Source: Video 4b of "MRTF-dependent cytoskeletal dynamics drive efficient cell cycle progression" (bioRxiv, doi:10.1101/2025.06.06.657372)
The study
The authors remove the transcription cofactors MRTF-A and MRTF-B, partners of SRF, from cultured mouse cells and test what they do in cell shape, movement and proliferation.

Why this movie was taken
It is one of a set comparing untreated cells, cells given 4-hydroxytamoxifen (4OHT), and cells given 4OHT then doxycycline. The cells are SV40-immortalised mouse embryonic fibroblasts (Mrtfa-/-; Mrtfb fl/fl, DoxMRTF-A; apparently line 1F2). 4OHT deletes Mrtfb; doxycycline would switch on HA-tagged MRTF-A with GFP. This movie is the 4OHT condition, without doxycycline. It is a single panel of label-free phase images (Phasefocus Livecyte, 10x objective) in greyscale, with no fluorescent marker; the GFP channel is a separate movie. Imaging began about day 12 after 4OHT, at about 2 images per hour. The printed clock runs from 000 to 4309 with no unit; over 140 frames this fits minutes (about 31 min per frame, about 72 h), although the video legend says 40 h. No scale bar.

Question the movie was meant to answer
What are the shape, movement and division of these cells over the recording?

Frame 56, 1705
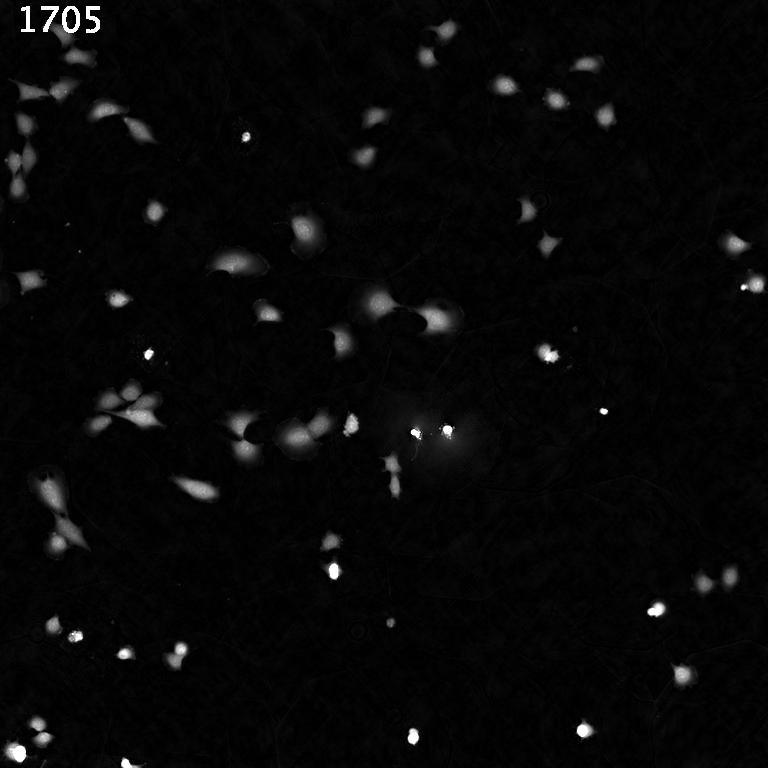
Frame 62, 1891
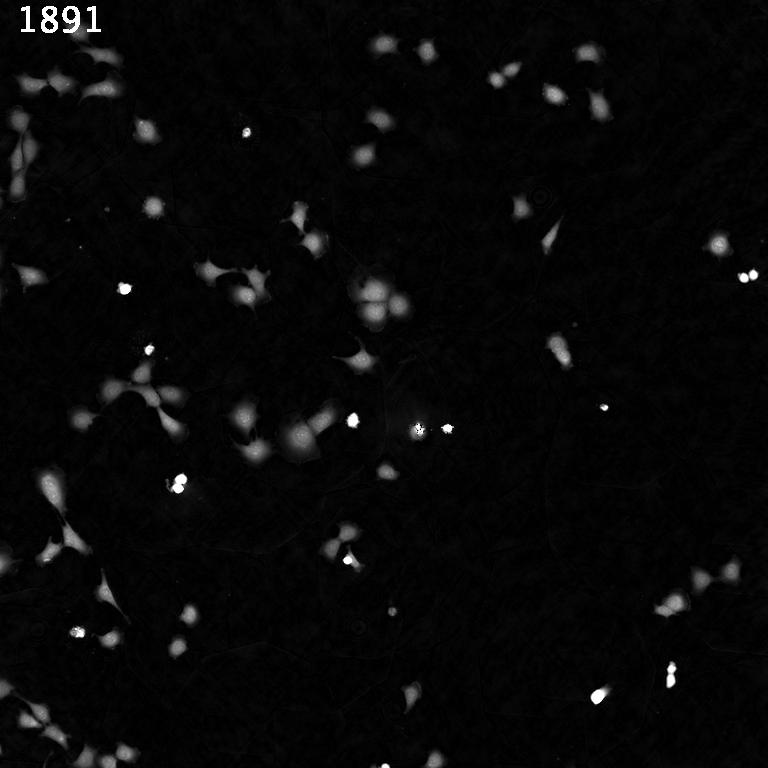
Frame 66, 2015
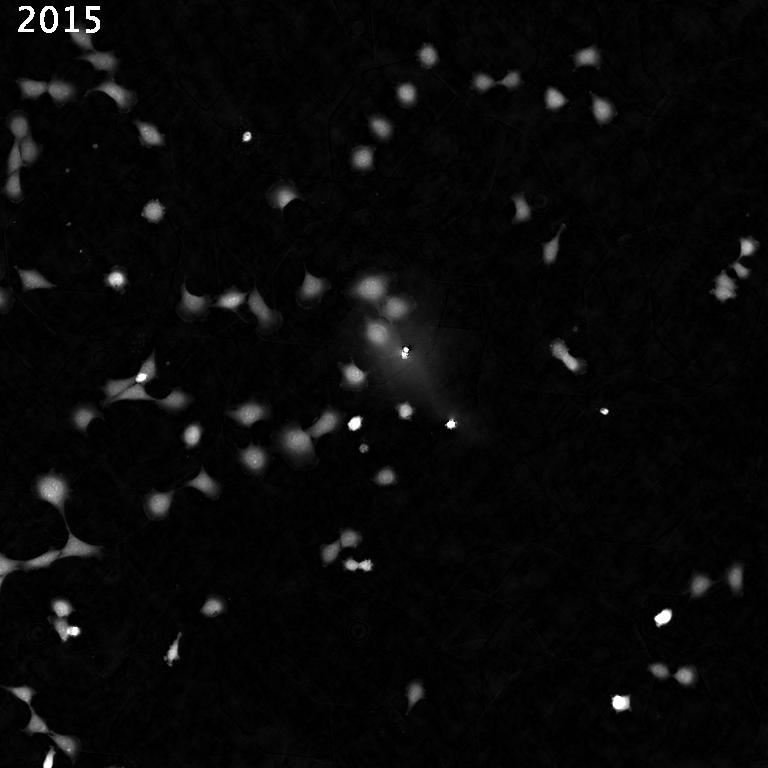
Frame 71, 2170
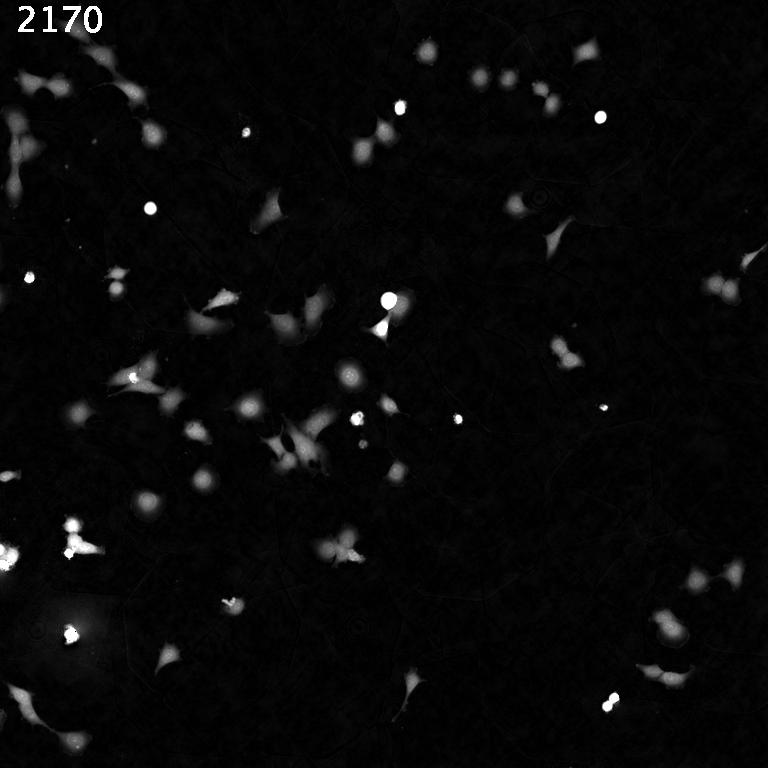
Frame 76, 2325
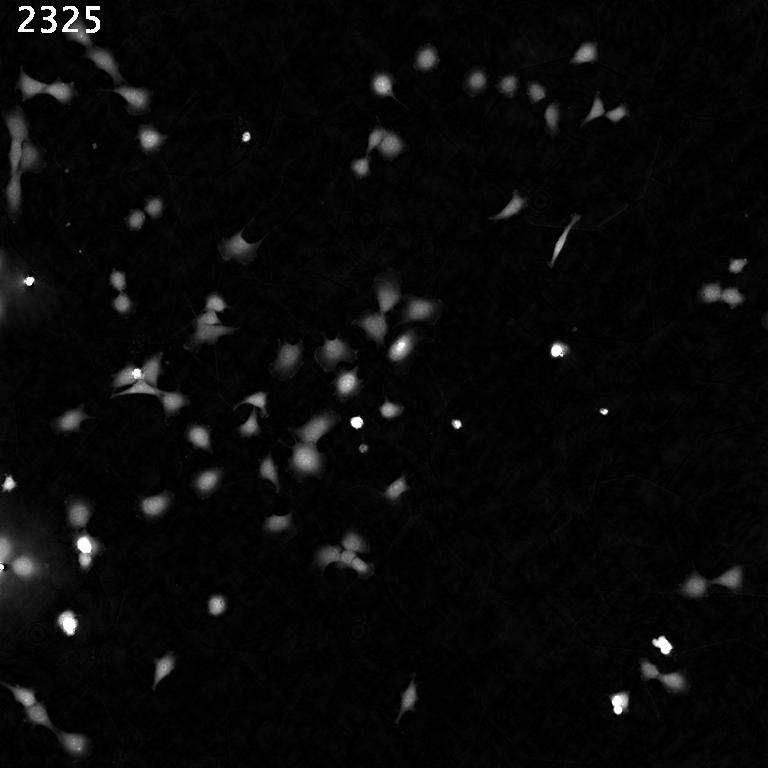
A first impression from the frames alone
A dense granular body is captured, then becomes scattered granules in a living cell, a candidate for engulfment and digestion. Seen: a compact cell becomes granular near 1581 and stays condensed for many hours. A cell extends over it by 2511 and moves with it. A saturated dense mass sits among the large cells from about 2821 to 3224, loses density by 3317-3348, and from 3441 to 4309 only fine dense granules remain, moving with one elongated living cell. Isolated dense bodies, such as the one at far right present from 000 and the one at upper left formed by 465, stay compact and apparently unchanged to the end. Known: fibroblasts can take up apoptotic cells. Inference: contact with a living cell may drive breakdown, with the untouched bodies as an internal comparison. The notes read the late flattening as evidence against death, but digestion or a recovering granular cell would both fit.

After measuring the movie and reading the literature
Dense mass was probably a slow-spreading daughter cell
In one event, a dead-looking cell is moved along by a neighbouring mouse fibroblast that then divides, and the large dense mass seen afterwards probably includes a daughter cell that later flattens with small dense granules in or on it, so engulfment and digestion are not shown.

What cannot be tested comes first. This label-free movie has no nuclear, membrane or lysosome marker, no depth, and its dense objects are clipped. Death, uptake and digestion are therefore inferences, and everything below rests on one event.

The first reader saw a dense granular body captured by a living cell and turned into granules. The start is there. A small cell repeatedly rounds and spreads, then stays condensed from about frame 57-59. A neighbour extends over it at 80-82 and the body moves along with it.

The next step was missed. At frame 89 the neighbour is a smooth bright sphere, like other rounding cells in the film. The body lies beside it, about 19 pixels away, and is still separate at 90. They merge at 91. A flat cell then appears at the right, and the rest stays dense. When that mass fades at 105-110, a flattened living cell is in its place. Three cells have become four. Summed phase does not fall during the fading, about 85k grey units before and after. The likeliest reading is that the mass was a daughter cell together with the corpse.

Several results weaken this. The figure at 90 is lobed. Cell partitions are unstable. If one daughter kept the corpse it should carry extra mass, but at 128-134 it had 40-46k against 45-50k in its neighbour. The mass stayed bright for 20 frames, while 17 cleanly measured rounding events took 1-7, median 3. Because that count includes the corpse, the true delay of the daughter is unknown.

Granules with less local signal than the body remain with that cell for about 30 frames. They may be inside it or on it; loss of the rest by detachment is possible.

The internal comparison fails. Three of 3 untouched bodies shrank. Of four contacted bodies viewed, two stayed compact for about 35 frames or more, and one became granular, as the reader would predict.

The full sequence was seen in 0 of 3 other phase movies, which were searched coarsely; dense bodies on or in cells occurred in 2 of 3. No role for MRTF loss can be claimed.

The paper plots only sphericity, velocity and displacement for this experiment (Fig S6E-F). It reports slow spreading and weak adhesion of MRTF-null cells (Fig S6B-D), which makes slow flattening unsurprising. Uptake of dead cells by fibroblasts is established (PMC6695441).

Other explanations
1. Reader's version: one corpse engulfed and broken down into granules. About 18%. For: focal excess drops, granules stay with a living cell, the dense state is long for a daughter. Against: corpse separate from its captor at 89-90; mass larger than the corpse; summed phase does not fall; a further cell appears.
2. The granular cell recovers and flattens. About 6%. Against: condensed for about 30 frames, and a division would account for the added cell.
3. Corpse detached and was lost, granules being the daughter's own. About 20%, overlapping the main reading. For: a disc at (363,445) touched a cell at 125-127, was gone at 128, and a like disc appeared at (333,311); identity not proven. Against: no dense released body seen near the group after 91.
4. Granules lying on the cell: not separable from uptake here.
5. Entry of the live daughter into a neighbour (entosis) and release. About 6%; no vacuole resolved.
6. Clipping hides the inside of the mass but does not create the motion or cell count.
Contact as the cause: of 4 contacted bodies viewed (A-D), C and D stay compact for about 35 frames or more, B becomes granular beside living cells (supports the reader), A is held compact for at least 92-80 frames of view and then leaves the crop. Untouched bodies also shrink, 3 of 3.

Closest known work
Nearest opened: PMC6695441 (passages). 21 of 21 normal tissue cell lines, including fibroblasts and virus-transformed lines, took up dead cells. Same: uptake by non-professional phagocytes. Differs: labelled cells and confocal sections, no MRTF loss. Left as new: only the unproven order of capture, division, slow flattening, in 1 event.
PMC5505699 (passages opened): a mitotic epithelial cell or daughter enters a neighbour. Same: starts at mitosis. Differs: live cargo, epithelial, inner cell mostly dies.
PMC5712531 (abstract only): fibroblast uptake of dead cells known for half a century.
PMC8085119 (abstract only): neighbours clear apoptotic embryonic cells.
One SRF/MRTF clearance search gave no direct match among its hits.

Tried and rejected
- Narrowest-column split of central and right cells: central 40-46k, right 45-50k at 128-134; at 122-124 central 49-53k, right 42k. Depends on the cut and goes against corpse mass lying in one daughter.
- Watershed split: central 60k, right 25k at 109, but 46k and 43k at 112; unstable. Seeded version unstable too, with a low sum of 70k at 98 and merged cells at 88, 94 and 102.
- Group total grey rises from about 146k at 87 to 174k at 107; no loss seen, but clipped frames are underestimated.
- First tracking of two untouched bodies used wrong coordinates, redone.
- Counts of long-lived dense tracks, 28 in 4b, 4 in 3b, 2 in 5b: not a clearance rate, since density and motility differ.
- Disc at (363,445) as a second engulfment: not kept, a like disc appears elsewhere at 128.
- Duplicated frames: none flagged.

